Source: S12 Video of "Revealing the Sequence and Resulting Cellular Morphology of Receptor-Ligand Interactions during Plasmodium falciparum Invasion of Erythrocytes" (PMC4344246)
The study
The authors film live blood-stage Plasmodium falciparum cultures as schizonts rupture and release merozoites, which contact human erythrocytes. They block individual parasite-erythrocyte interactions, or change the conditions, and compare how merozoites and erythrocytes behave.

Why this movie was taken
It tests the need for calcium outside the cells. Erythrocytes have no known calcium stores, so the medium was an obvious source. Parasites of the W2mef strain were washed into and filmed in calcium-free DMEM with the calcium chelator EGTA (2.5 mM in the methods). It is a single transmitted-light (brightfield) panel with no fluorescent marker, so grey levels do not report calcium. Cells settled as a monolayer in a dish at 37°C. The caption gives 4 frames per second; the printed clock runs from -10 s to 180 s. What time zero marks is not stated, though it may be schizont rupture. No scale is given.

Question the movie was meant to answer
Without external calcium, how do released merozoites behave around erythrocytes, and what, if anything, happens to the shape of the erythrocytes they contact?

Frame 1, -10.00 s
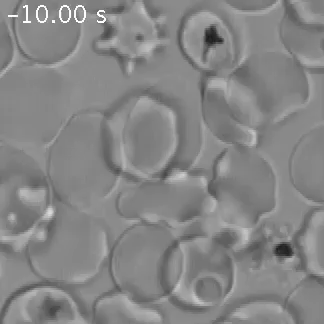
Two cell types meet here: human erythrocytes, and the *P. falciparum* parasites that grow inside some of them. A mature schizont normally ruptures its host cell and scatters merozoites, which must enter new erythrocytes within minutes. In earlier work, a merozoite attaches and deforms the host membrane, reorients its apex, forms a tight junction and drives itself inward by actomyosin. The erythrocyte often then shrinks into a spiky echinocyte. Calcium flux at the apical contact has been linked to these later steps. With EGTA holding external calcium very low, the movie asks which steps survive; the parasite's own internal stores may still support egress and motility.

Before time zero, several erythrocytes carry parasites, recognisable by dense haemozoin, the crystal left from haemoglobin digestion. One rounded infected cell near the spiky erythrocyte holds a compact pigment mass. A second, blurrier pigment mass lies in the crowded gap just above the erythrocyte that carries a ring, probably a mature parasite partly hidden by its neighbours. Either could rupture. Beside it, a denser pigment clump lies among small granules without a clear host outline, probably remains of an earlier rupture. I cannot identify a merozoite invading.

Most erythrocytes are smooth, though some are folded or indented by crowding. One is already a strong echinocyte, so spikes alone cannot be credited to the coming release; only a change following a merozoite contact would count.

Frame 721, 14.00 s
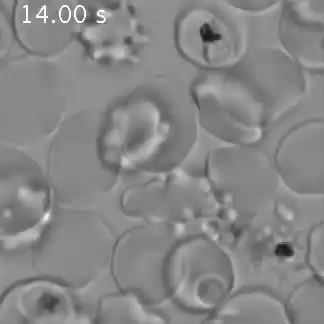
A schizont has ruptured, so egress went ahead with external calcium chelated. The half-hidden pigmented parasite above the ring-containing cell swells and brightens from about -4 s, then bursts between 0 and 0.5 s and scatters bright merozoites, which supports time zero as rupture. In other work, egress depends on parasite cGMP signalling that raises calcium from internal stores (PMC3942320), which would explain this. The pigmented cell near the echinocyte is still intact.

Many merozoites stay close to the rupture site, several on or beside the lumpy erythrocyte and its right-hand neighbour. One small body, probably a merozoite, sits at the edge of the stacked central pair from about 10 s. Between 13 and 14 s the upper cell of the pair puckers and crumples with a small body at its rim, while its larger oval partner stays smooth. This local start suggests that merozoites can still adhere and strongly deform host membrane in low calcium, although early echinocytosis is possible. No entry is visible. The older echinocyte was spiky beforehand and is not evidence.

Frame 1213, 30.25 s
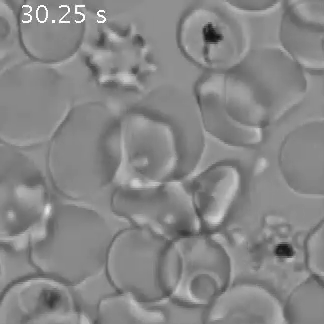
Merozoites keep gripping and bending host membrane without external calcium, and the bending is reversible. The upper cell of the central pair, crumpled at 14 s, relaxes by about 18–19 s, buckles again at about 22 s with a bright body at its lower rim, opens by about 24.5 s, crumples a third time at 25–26 s along its left margin, then smooths by 27.5 s. Its oval partner stays smooth throughout. That recovery makes early echinocytosis unlikely; repeated pulling by attached merozoites fits better. The lumpy erythrocyte below also changes contour as small bodies shift along its edge.

The clearest new response is in the erythrocyte to its right. It stays broad and only shallowly indented until about 29 s, with several small bodies clustered at its lower margin, then within about a second folds into a narrow, thick-rimmed shape, with small bodies in the cleft beside it. A merozoite probably wrapped or pulled it, though tipping onto its edge could contribute.

In other work, such deformation depends on parasite actomyosin (PMC7644091), which internal calcium could help to regulate. I see no clear entry and no new spiky echinocyte.

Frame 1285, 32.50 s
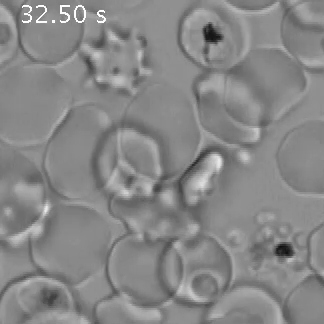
Attached merozoites are probably still working hard on this cluster, and the deformation has intensified. The right-hand erythrocyte narrows further by 30.5 s. It then swings and draws away from the cell below, becoming a compact, tilted rod with a ragged lower edge by 32.25 s. Small bodies lie at its lower end at 31.25–31.5 s, so merozoite pulling or wrapping fits, but a disc turning onto its edge would also look narrow. The ragged edge could be attached parasites or membrane folds; it is not yet convincing echinocytosis.

The upper central cell buckles a fourth time, abruptly between 31.5 and 32 s, pinching into sharp folds where small bodies had been sitting. The lumpy cell's right end changes at the same moment, while most surrounding erythrocytes keep their shape. The cluster may therefore be mechanically coupled, with adherent merozoites or membrane contacts passing force between neighbours. Low external calcium evidently does not stop this vigorous phase, but I still see no definite entry.

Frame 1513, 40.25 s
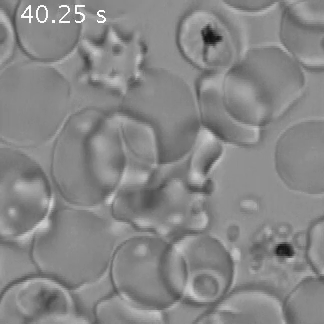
The erythrocytes recover from this bout of bending within seconds, while some small bodies, probably merozoites, settle onto the dish. The upper central cell is still crumpled at 34 s, then unfolds over about 4 s as it shifts toward its left neighbour. By 38 s its sharp pleats are gone, leaving a broad lower fold and, by 39–40 s, a bright body at its lower left corner. Buckling took under a second. Erythrocytes held out of shape for up to two minutes recover with a time constant of about 0.1–3 s (PMC5324053), so free relaxation could explain this, although a pull that fades gradually could also slow it.

The rod-like erythrocyte becomes smooth-sided by 34 s, then shows a curved hollow, consistent with a disc seen nearly edge-on. Its ragged edge at 32.25 s was therefore probably attached bodies or transient folding, not early echinocytosis. A small dark body touches its side from 33 s and its lower end by 36.5 s, but the cell slides past while the body stays in place. The body is therefore probably stuck to the dish and is not evidence of firm adhesion. Another settles near the ring-containing cell at about 34 s. The cell below stays lumpy, with small bodies at its right end. I see no definite entry or new echinocyte.

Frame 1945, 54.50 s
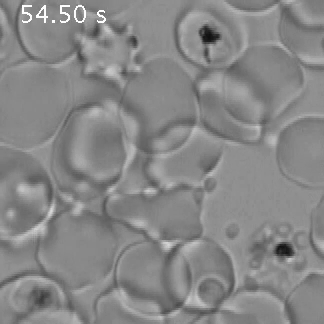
The deformation phase is fading across the cluster, and the erythrocytes are recovering. The rod-like erythrocyte reopens from 42.5 s, mostly within five seconds, into a broad cell tucked under the oval partner of the original central pair. It was therefore only folded or tipped, with no lasting collapse. The dark body on the dish stays put as the cell spreads past it.

The lumpy erythrocyte smooths more slowly: its bright bumps persist to 50 s and are nearly gone by 54.5 s. They may have been membrane humps that relaxed, or merozoites that detached or left focus; nothing shows entry. The upper central cell slides off its oval partner and by 53 s lies on top of its left neighbour. On the way it is pinched at about 48.5–50.5 s, with a small body at its upper rim, and recovers by 52.25 s. The pinch begins beside that body, so some parasite pulling probably remains.

A bright free body drifts to the isolated erythrocyte on the right by about 47.5 s, crosses its edge without denting it, and by 54.5 s is in the gap between that cell and the overlapping pair next to it. With ordinary calcium, invasion and then echinocytosis often follow strong deformation; so far I see neither here.

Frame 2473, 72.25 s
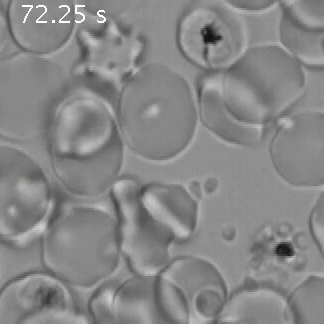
Strong deformation has resumed, so my reading that this phase was fading was premature: erythrocytes can recover and then be bent again without external calcium. The clearest case is in the overlapping pair beside the isolated right-hand erythrocyte. A bright body, probably a merozoite, has sat in the gap between them since about 54 s. At 63–63.5 s it shifts onto the pair's right-hand cell, whose lower margin puckers at that spot by 64 s and is deeply folded at 65–65.7 s. By 66.3–66.7 s the membrane is opening with the body outside it, and by 68 s the cell is smooth and the body back on the isolated cell's rim. This is contact, a few seconds of pulling, then release without entry.

The reopened central cell narrows by 57.5 s, becomes a thin rod by 60.5 s, twists, and crumples against the lumpy cell by 66.5 s, then lies beside it with a sharp fold. The lumpy cell swings lengthwise and gains a waist between 66.5 and 69.25 s. Bright bodies lie on or beside both, but the cells may also be dragging each other.

The oval partner of the original pair stays smooth despite a bright body over its face, so contact alone does not deform it. The pleated cell, now on its left neighbour, buckles again from about 68.3 s with bright bodies at its rim. I see no definite entry or new echinocyte.

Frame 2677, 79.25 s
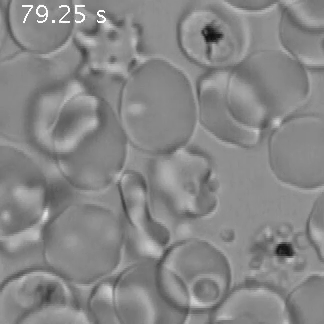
The central erythrocytes are still being bent hard more than a minute after rupture without external calcium. The sharply folded cell turns nearly edge-on at 73.5 s, reopens within a second or two, then moves up against the smooth oval partner of the original pair, broad and ragged-edged by 78–79.25 s. Attached merozoites could be wrinkling it, and early echinocytosis is possible; whether the edge smooths again will help decide. The two dark bodies it now overlaps have moved little. The right-hand one is fixed on the dish and cannot be pulling the cell along; the other may be held more loosely.

The lumpy cell narrows into a slender, club-ended shape by 77–79.25 s. A bright body, probably a merozoite, appears at its upper tip by 74.5 s and is still there at 79.25 s, fitting adhesion for several seconds.

The pleated cell that buckled repeatedly in the first half minute is still buckling. It lies on the smooth left neighbour, and from 75.5 s it crumples strongly and shifts outward. One erythrocyte is therefore being deformed again and again over about a minute, as attached merozoites would do, while the cell beneath it stays smooth. A bright body slides across the oval partner without denting it. I see no definite entry.

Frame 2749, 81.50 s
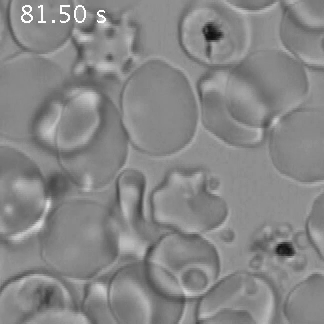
Free erythrocytes are being jostled as well as bent, so not all of this reshaping can be credited to merozoites. Between 80.5 and 81.25 s the ring-containing cell, its lower neighbour and the isolated erythrocyte on the right shift abruptly, while the old pigment remnant stays fixed. The lower neighbour starts to fold in the same moment. This suggests flow, or pushing through the crowded layer. The slender cell's clubbed lower end also spreads and blurs, so neighbours may have deformed it.

The ragged cell pulls away from the smooth oval cell and flattens. Its lower right margin has rounded out, but blunt scallops remain above and on the left, which leaves persistent wrinkling or early echinocytosis open. A dark body stays put as the cell edge withdraws, supporting attachment to the dish.

The bright body at the slender cell's tip leaves it by 80 s and moves along the oval erythrocyte beneath the pleated cell, so that contact lasted only about five seconds. The one over the smooth cell of the original pair disappears by 81.5 s, probably leaving focus, with no dent or visible entry.

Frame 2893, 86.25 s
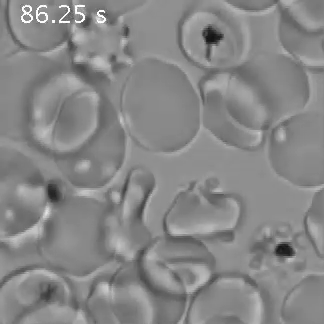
The erythrocyte membrane keeps its elasticity, and the crumpled cells are recovering while merozoites stay close by. The crumpled upper cell of the left-hand pair is still compact at 82.25 s, then reopens into a broad, smooth disc by 84 s. The lower neighbour of the ring-containing cell, sharply folded at 81.7–83 s, reopens by about 85 s. It folded as the whole group shifted, so pushing explains it at least as well as a parasite. The ragged cell tilts and shifts away, and its left edge smooths. The remaining puckers gather at its upper rim, where small bodies sit. That local pattern weakens early echinocytosis, which usually spreads spikes over the whole cell; attached parasites or a membrane tether could produce it.

Bright bodies, probably merozoites, cross the smooth partner in the left-hand pair. Another holds beside the slender cell from 83.25 s while that cell's lower end stays spread and bumpy, and one rests near the rim of the isolated erythrocyte on the right. Neither of the last two makes a clear local dent, so many contacts are weak or at a different height.

A dense pigment mass settles beside the left-hand infected cell by about 84 s. It is probably residual haemozoin from a burst schizont, and its arrival shows that loose material is drifting. I see no definite entry or new echinocyte.

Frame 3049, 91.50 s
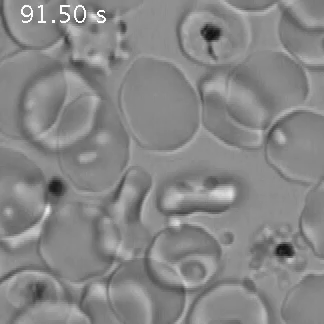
Parasite contact here leaves no lasting mark on the erythrocyte. The ragged cell loses most of its puckers by 88 s, then turns edge-on by 89 s and shows as a smooth bar. That further weakens early echinocytosis, because true spikes should persist as the cell turns. Its lower edge swings in toward two small bodies at the puckered upper rim, which hardly move. They are probably merozoites, and the cell may be pivoting on a tether between them and the dish, though a loose disc could also tip in flow. It begins to tilt back by 91.5 s, while the dark body near its former lower edge stays put.

A bright body, probably a merozoite, lies over the ring-containing cell at 89 s and reaches its upper rim by 90.5 s. The rim notches slightly and then evens out, with the body outside at 91.5 s, so this contact did not become entry. Another stays beside the isolated erythrocyte's rim, about nine seconds after first appearing there, without a dent. I see no definite invasion or new echinocyte.

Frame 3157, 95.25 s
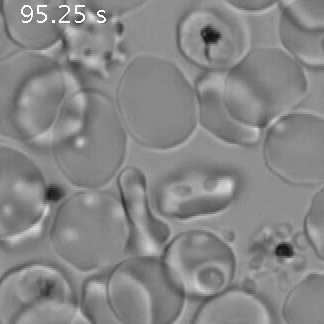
The erythrocytes are bending again beside small bodies. The reopened upper cell of the left-hand pair is still rounded at 94.5 s, but its lower right margin buckles by 95.25 s, with a bright body, probably a merozoite, at that edge. This speed and place fit a local pull. Its partner stays smooth. The slender cell becomes a waisted club with a flared foot by 92.25 s and stays smooth-edged rather than spiky, probably under merozoite pulling or pressure from neighbours.

The edge-on cell tilts open with few puckers, so echinocytosis looks less likely still. Its two dark bodies hardly move as its face opens around them; they may be stuck to the dish beneath it, which weakens my tether idea.

The ring-containing cell shifts sideways, carrying its ring along as an intracellular parasite should. The bright body I thought had failed to enter lingers at its rim to 94.5 s, then is probably the blurred spot over its face; this could be passage above it, and entry is not shown.

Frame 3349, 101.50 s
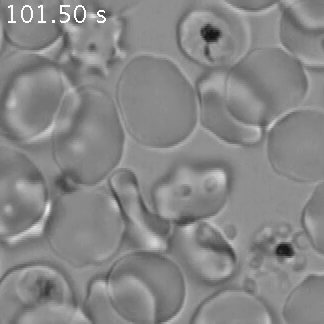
The merozoite over the ring-containing erythrocyte has probably gripped and sharply folded it, the clearest contact-then-deformation sequence in a while. The bright body at its face comes into focus at 96.25–97.25 s. By 98.25 s the cell has collapsed into a narrow, creased shape with that body in the hollow beside the fold. This weakens my idea that it was only passing overhead, although the ragged cell reaches the same rim at 97.25 s and could have pushed. The fold lasts to 101.5 s while the body dims; it may be partly wrapped or out of focus, so entry is not shown. The ring stays at the far end, so an existing infection does not prevent deformation.

The ragged cell opens fully but its upper rim scallops again, which keeps local puckering or early echinocytosis possible. Its two dark bodies still hold position, fitting attachment to the dish. The upper cell of the left-hand pair regains a rounded outline as the nearby bright body blurs, so that buckle was also reversible.

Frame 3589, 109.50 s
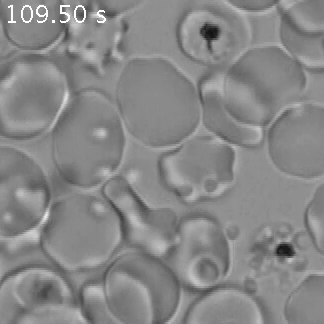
The folded ring-containing erythrocyte opens slowly after its ragged neighbour reshapes, so another collapse ends without visible invasion. The two cells stay pressed together to about 105 s, when the ragged cell abruptly folds and draws up. The ring cell's crease then opens over about three seconds, to 108 s, although the cell is still narrow at 109.5 s. The fold lasted about ten seconds, and recovery this gradual suggests that contact or adhesion was released little by little. That timing means I gave the merozoite too much credit at 101.5 s; pressure or adhesion from the ragged cell probably helped hold the fold. The existing ring now lies clear at the far end, with no convincing second parasite.

The ragged cell, folded over its lower part, partly reopens by 109.5 s. Blunt scallops now run along several margins, so early echinocytosis is again possible, though it has smoothed before. Its two dark bodies keep their positions as it shifts, further supporting attachment to the dish.

Bright bodies, probably merozoites, move over the smooth oval cell and appear at the isolated right-hand cell by 107 s without denting either. The loose pigment mass leaves the left-hand infected cell and drifts over the oval cell from about 102 s, so some of the movement here is passive drift. The slender cell remains club-shaped, so some deformations persist longer.

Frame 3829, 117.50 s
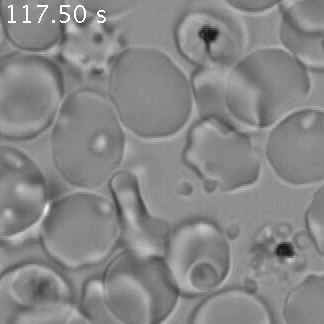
The ring-containing erythrocyte completes a slow recovery. Still narrow at 111 s, it rounds into a broad disc by about 115 s, some ten seconds after its crease began to open, carrying its single ring. An erythrocyte released after brief loading recovers in about 0.1–3 s (PMC5324053), so contact with its neighbours or the dish probably slowed it. A small bright body, possibly a merozoite, sits between it and the slender cell's flared foot until about 116 s, yet does not prevent this recovery. The slender cell remains a smooth club.

The ragged cell unfolds by 111 s, but its scallops persist while it lies flat and as it moves off after 115 s. Early echinocytosis is therefore more plausible than I judged at 91.5 s, though its lower right margin is smooth. It leaves one dark body on the dish; its edge steps around the other at 116.25 s, suggesting local snagging or adhesion.

As it reaches the overlapping pair, the lower cell abruptly draws in by 117.5 s, probably pushed or dragged by this neighbour. Bright bodies, probably merozoites, linger over the oval and isolated right-hand cells without dents or definite entry.

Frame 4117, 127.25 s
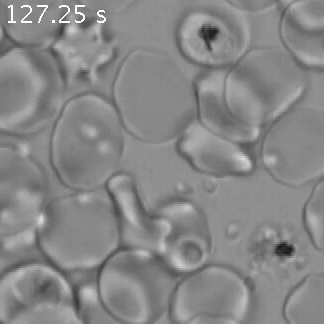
The erythrocytes keep deforming each other in the crowded layer, and contacts with small bodies still end without visible entry. Between 120.5 and 122.25 s the ring-containing cell shifts toward the slender cell while the erythrocyte below it creases and moves the same way, which suggests flow or pushing. The ring cell then overlaps the slender cell's flared foot, whose edge becomes lobed by 125.5 s. Compression or adhesion between the two cells probably causes this, though a hidden merozoite is possible.

A bright body, probably a merozoite, reaches the slender cell's upper end by 119.25 s, moves down its side and is gone by 124 s, leaving the club shape unchanged. Others move over the oval cell and the isolated right-hand cell without denting them.

The lower cell of the overlapping pair extends again, so its retraction was reversible. Against it, the ragged cell narrows into a thick, tilted shape with fewer scallops, weakening early echinocytosis again, although tilting may hide some. I see no new echinocyte.

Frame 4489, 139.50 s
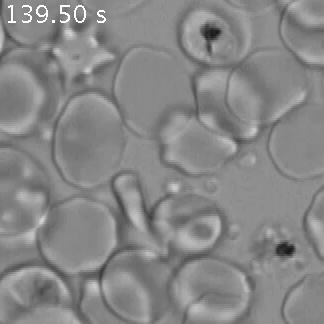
The ring-containing erythrocyte rounds up and pulls free of the slender cell, so its contact with that cell is reversible. The lobed edge fades by about 133 s as the ring cell shifts and turns, and by 139.5 s the slender cell's flared foot has become a narrow tail. That supports compression or adhesion between the two over a hidden merozoite. The ring travels with its host, which keeps a crease. The erythrocyte below also moves and deepens its fold, with no visible parasite on it.

A bright body, probably a merozoite, holds just above the ring cell's rim from 131.25 s without indenting it. Another leaves the isolated erythrocyte by 131.25 s, ending a contact without visible entry. Those over the oval cell fade from view without denting it.

The ragged cell opens flat again, and its scallops reappear along the upper and left margins. Tilting had therefore hidden them, and I was wrong to weaken early echinocytosis at 127.25 s; local puckering remains possible. It is far less spiky than the older echinocyte.

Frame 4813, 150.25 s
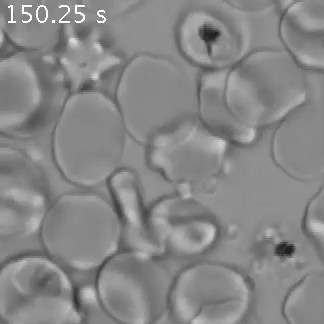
The merozoites, or what are probably merozoites, now hold contact for several seconds at the gap between two erythrocytes, still without visible entry. The bright body above the ring-containing cell touches its rim by 141–143 s. It then lies between that rim and the ragged cell's lower edge from 145 s, joined for a while by a second small body. It could bridge both membranes, but the gap is too small to show whether it adheres to both. The ring cell flattens and deepens its crease around 145 s, and by 150 s its ring is clear again, with no second parasite.

The ragged cell stays open and scalloped throughout, with blunt points now on its upper and left margins and near bodies at its lower right. This makes early echinocytosis more plausible, although mechanical puckering still fits. The body at its right margin shifts along with it, so not all the nearby bodies are fixed to the dish, as I had suggested.

The oval cell's overlying bodies are gone by 145 s, leaving it smooth.

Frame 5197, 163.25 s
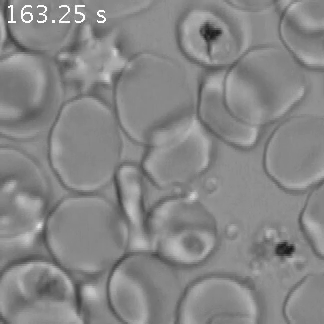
The ragged erythrocyte relaxes while a probable merozoite keeps its hold nearby, so prolonged contact again neither leads to visible entry nor leaves lasting spikes. The ragged cell loses most of its blunt points within about four seconds, the right margin first. The body at that margin is gone by 152.5 s, so release of a local pull is possible, though one coincidence is weak evidence. The cell also tilts as it smooths, folds sharply at about 161–162 s, and reopens by 163.25 s with mostly straight edges. Tilting may hide some points, but such rapid reshaping fits mechanical puckering better than stable echinocytosis, so I overrated echinocytosis at 150.25 s. At 153–156 s its lower rim appears drawn out as a thin strand toward a small body stuck to the dish, which fits local adhesion.

The ring-containing erythrocyte rounds out and its crease softens, despite a bright body that has stayed at its upper rim for about 20 s. By 163.25 s that body sits on this rim, clear of the ragged cell, with a fainter small body beside it. It appears to adhere without denting the membrane. The ring cell still shows only its original parasite. The slender cell keeps its rod shape.

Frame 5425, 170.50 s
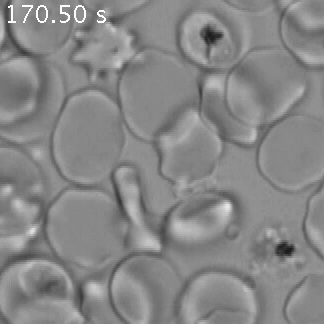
The ring-containing erythrocyte folds again beside the small bodies at its upper rim, probably merozoites, so prolonged contact can still be followed by strong deformation without external calcium. The bright body edges over the rim at 164.25 s and has a second beside it by 165.5 s. Between then and 167 s the cell shifts and creases diagonally, and by 168.25 s it is a tilted, folded oval with its ring hidden. Merozoite pulling fits, but the slender cell's foot flares and other cells move too, so flow or neighbour contact may contribute. The bodies remain in the gap outside the cell, with no visible entry.

The ragged cell also shifts, and blunt scallops return along its left margin; its smoothing at 163.25 s was therefore temporary. By 170.5 s its lower margin appears drawn toward those bodies, as adhesion or a membrane tether would do, though overlap is possible. Local puckering still fits better than uniform echinocytosis. The body the ring cell now reaches at its right stayed put, probably stuck to the dish.

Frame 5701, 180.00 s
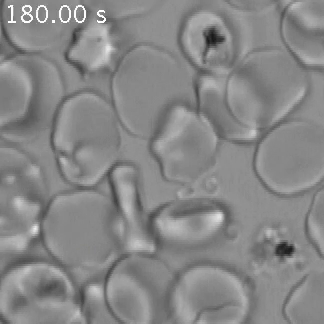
A probable merozoite has gripped and sharply buckled the oval erythrocyte, which stayed smooth through earlier contacts. A bright body reaches its lower left margin at about 172 s and stays on one spot for some five seconds without denting it. At 177.3 s the membrane caves in beside the body, and the cleft deepens into a curled fold by 180 s. The lag, local start and lack of a matching shove from neighbours favour parasite pulling, so some merozoites probably stay active three minutes after rupture. The fold could be wrapping, but entry is not shown.

The ring-containing erythrocyte flattens further by 174 s and stays folded. Small bodies remain outside it, and the ragged cell's lower margin still tapers toward them, supporting adhesion or a tether. The old echinocyte narrows in about a third of a second near 176 s, with spikes still along its visible sides, so it has turned rather than recovered its smooth shape.

In this field, egress, contact and probable merozoite-driven deformation continue without external calcium. I saw no definite invasion or convincing new echinocyte, although this last contact is unresolved and one movie without its control cannot assign the cause.

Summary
*P. falciparum* merozoites leave a ruptured schizont, adhere to erythrocytes and pull on their membranes, probably using actomyosin, which strong deformation requires (PMC7644091), regulated by calcium from internal stores. Here a schizont swells from about -4 s and bursts between 0 and 0.5 s with external calcium chelated. The erythrocytes at the rupture site then deform strongly. One pleated cell buckles at about 14, 22, 26 and 32 s, slides onto its oval left neighbour, and buckles again near 50, 68–82 and 95 s, recovering each time. Its original partner stays smooth. The right-hand neighbour folds between 29 and 30 s, reopens by about 47 s, refolds at 57–66 s and later becomes scalloped to a varying degree, as the ragged cell.

Other bending has mixed causes. Neighbours and probably flow also move and press the cells, so the ring-containing cell's fold at 98 s, which opens slowly until about 115 s, cannot be credited to a merozoite alone. Many probable merozoites cross or linger on cells without denting them, and some settle on the dish. Two contacts are clearest. At 63–68 s a body moves onto one cell of the right-hand overlapping pair, which folds there and reopens with the body outside. At 177–180 s the oval cell caves in beside a body that had held its rim for about 5 s. I saw no definite entry.

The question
The movie answers it partly. Without external calcium, merozoites are released, contact erythrocytes and probably deform them repeatedly and strongly. Most folds reverse within seconds to tens of seconds. No contacted cell becomes a convincing echinocyte. The strongest spiky cell was spiky at -10 s, and the ragged cell's scallops wax and wane (79, 127, 139, 163 and 180 s), fitting local puckering better, though weak early echinocytosis remains possible.

Companion movies sharpen this. In the same strain filmed as the untreated example, labelled deformations last roughly 6–9 s and small parasites then appear inside the cells. With cytochalasin D, several erythrocytes turn spiky after contact without the strong folding seen here, and with RON2 peptide contacted cells also turn spiky. Here the pattern is the reverse: strong, recurring folding without new spikes. A second calcium-free movie also shows strong folding and no clear echinocyte over about two minutes. This fits a need for external calcium after deformation, at least for echinocytosis. It does not prove one: these are single fields, entry may be missed out of focus, and the last contact is unresolved.

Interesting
The same erythrocyte is buckled again and again for over a minute. In other work, failed invasions show more of the strongest deformations than successful ones (PMC7644091). Merozoites that cannot progress may therefore keep pulling, or several may attack in turn (moderate confidence). Labelled merozoites, counted per cell with and without EGTA, would separate these.

The older echinocyte keeps its spikes to about 175.5 s, then looks narrower within a third of a second. That is too fast for spike loss and some spikes remain, so it probably turned on its side (high confidence).

The slender cell is a club or rod for most of 77–180 s, but its lower end spreads and becomes bumpy from about 81.5 to 91.3 s, then snaps back within a second. It is therefore not permanently set. Erythrocytes recover in 0.1–3 s after up to two minutes of loading, but take about 8–10 s after three to five minutes (PMC5324053), so adhesion or confinement probably holds this shape (moderate confidence); an edge-on view could contribute. Three-dimensional membrane imaging in a sparser layer would test this.

The oval cell tolerates earlier contacts, then buckles after about 5 s on one spot. A merozoite may need to attach or reorient before pulling (low confidence, one event). Labelled merozoites, with and without cytochalasin D, could show this.

